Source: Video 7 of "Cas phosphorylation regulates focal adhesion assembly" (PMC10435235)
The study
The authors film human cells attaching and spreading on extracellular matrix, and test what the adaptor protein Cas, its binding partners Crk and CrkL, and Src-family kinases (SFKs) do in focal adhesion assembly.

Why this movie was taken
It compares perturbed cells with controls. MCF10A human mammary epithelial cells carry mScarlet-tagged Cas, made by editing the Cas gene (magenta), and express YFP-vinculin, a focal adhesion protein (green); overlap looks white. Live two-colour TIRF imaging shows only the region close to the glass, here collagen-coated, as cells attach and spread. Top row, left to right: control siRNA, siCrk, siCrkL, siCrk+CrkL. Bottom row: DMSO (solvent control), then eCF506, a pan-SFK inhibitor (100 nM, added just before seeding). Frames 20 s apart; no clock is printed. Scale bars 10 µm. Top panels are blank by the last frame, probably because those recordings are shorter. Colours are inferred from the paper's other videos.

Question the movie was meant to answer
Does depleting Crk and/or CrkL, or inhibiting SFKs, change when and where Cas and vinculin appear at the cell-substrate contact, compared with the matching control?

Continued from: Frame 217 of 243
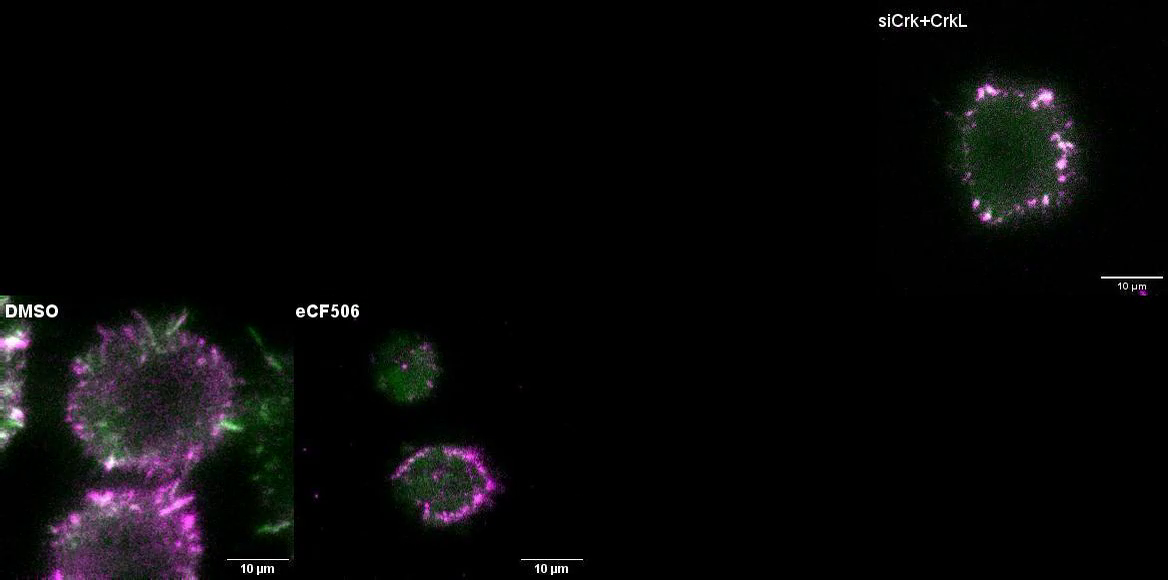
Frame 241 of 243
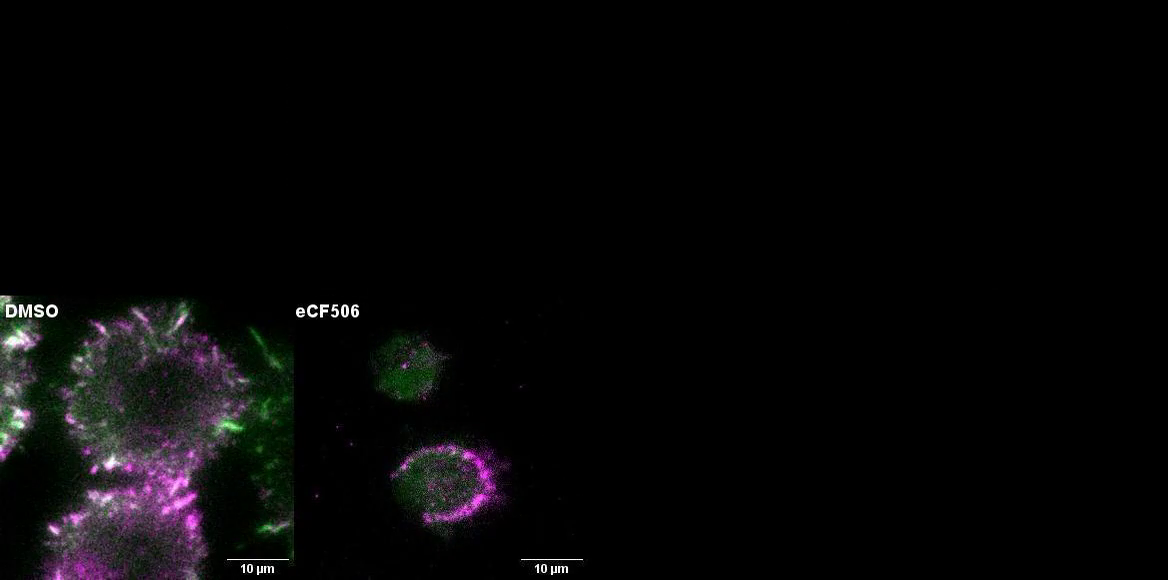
The DMSO cells are still spreading while their adhesions mature. Over a little less than three minutes the upper one widens by about 2 µm to roughly 30 µm, Cas and vinculin overlap more along its radial margin adhesions, and its edge meets the lower cell along part of their gap. New adhesions are probably being secured and loaded by actin bundles as the edge advances.

The larger eCF506 cell instead keeps Cas concentrated in a thick crescent at one end, leaving the other Cas-poor. A diffuse Cas fringe repeatedly appears beyond the crescent and fades within a minute or so, but the dense rim does not follow it and the footprint stays near 17 µm. The membrane probably probes outward without building lasting adhesions. Small vinculin puncta overlap parts of the rim but are no stronger than before, and the smaller cell retains just scattered Cas spots.

The doubly depleted recording ends with its adhesions unchanged. Overall, Cas still reaches the contact edge under either perturbation; what appears impaired is sustained spreading and, with eCF506, the build-up of vinculin at Cas sites, though these few cells cannot establish that.

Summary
MCF10A cells bind collagen through integrins, which cluster and recruit Cas. From other work, SFKs phosphorylate Cas, Crk/CrkL dock on it (PMC12071665), and Rac and Rap1 then drive spreading, while vinculin reinforces sites under tension. The movie spans about 27 minutes, because each 20-second image is held for three frames. At the first frame Cas already marked small contacts, although the siCrkL cell was further along and already had vinculin clusters. By about 7 minutes the siCtrl and siCrk cells had turned filled Cas pads into marginal rims. Vinculin clusters appeared around the siCtrl margin at 6–7 minutes and strengthened as its rim resolved into fewer radial clusters; in siCrk they became clear only at 13–15 minutes, and stayed weaker. From about 16 minutes siCrk mostly refined adhesions, while siCtrl spread slowly for a few minutes more. The doubly depleted cell spread until about 10–13 minutes, then stopped at roughly 20 by 25 µm, with Cas and vinculin at its corners and edge. The upper DMSO cell spread steadily to roughly 30 µm, its vinculin building throughout, while the larger eCF506 cell stayed near 17 µm, repeatedly rearranging peripheral Cas.

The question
Partly. Losing Crk or CrkL alone did not prevent marginal Cas, vinculin recruitment or spreading (frames 67 and 148). Double depletion left Cas clustering and vinculin recruitment intact. The cell kept pace early, then stopped on sparse adhesions enclosing under half the siCtrl area (frames 118 and 208). Under eCF506, Cas still reached the edge and small vinculin puncta overlapped it, but that vinculin did not build up and spreading stalled from about 3–5 minutes, whereas in DMSO vinculin at Cas sites more than doubled (frames 46 and 241). Where the proteins appear is therefore readable. When is only partly so: vinculin lagged Cas by minutes in siCtrl and longer in siCrk, but cells began at different stages, display scaling may differ, intense Cas can mask vinculin, and knockdown is not shown. Controls also vary: at 13 minutes the upper DMSO cell was no larger than the doubly depleted one. One or two cells per condition cannot establish the effects.

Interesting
1. The siCrk cell kept a Cas-poor notch open from about 7 minutes until its recording ended, while one lip became a pointed, vinculin-containing adhesion and the other put out a small Cas hook. Membrane may be lifted there, or an actin cable may span the gap. The notch is clear; its cause is a guess. Image actin, membrane and collagen together, then relax myosin.

2. Cas behaved differently at two cell contacts: where a neighbour met the siCrk cell and displaced its edge by 2–3 µm, the siCrk rim thinned and the shared border broke into clusters over about 12 minutes, whereas DMSO cells, in touch for only a few minutes, kept abundant Cas where they met. Contact age or junction formation could decide whether adhesion renewal stops. Confidence is low, since overlap confuses ownership. Mix differently tagged cells and label E-cadherin.

3. The larger eCF506 cell concentrated Cas in a crescent at one end and repeatedly put out a diffuse Cas fringe there, which withdrew or faded within a minute or so without the rim advancing. Cas polarity may persist without adhesion loading, or residual SFK activity may act locally. The pattern is clear in one cell; the mechanism is uncertain. Combine inhibitor washout with traction imaging, actin and phospho-Cas staining.

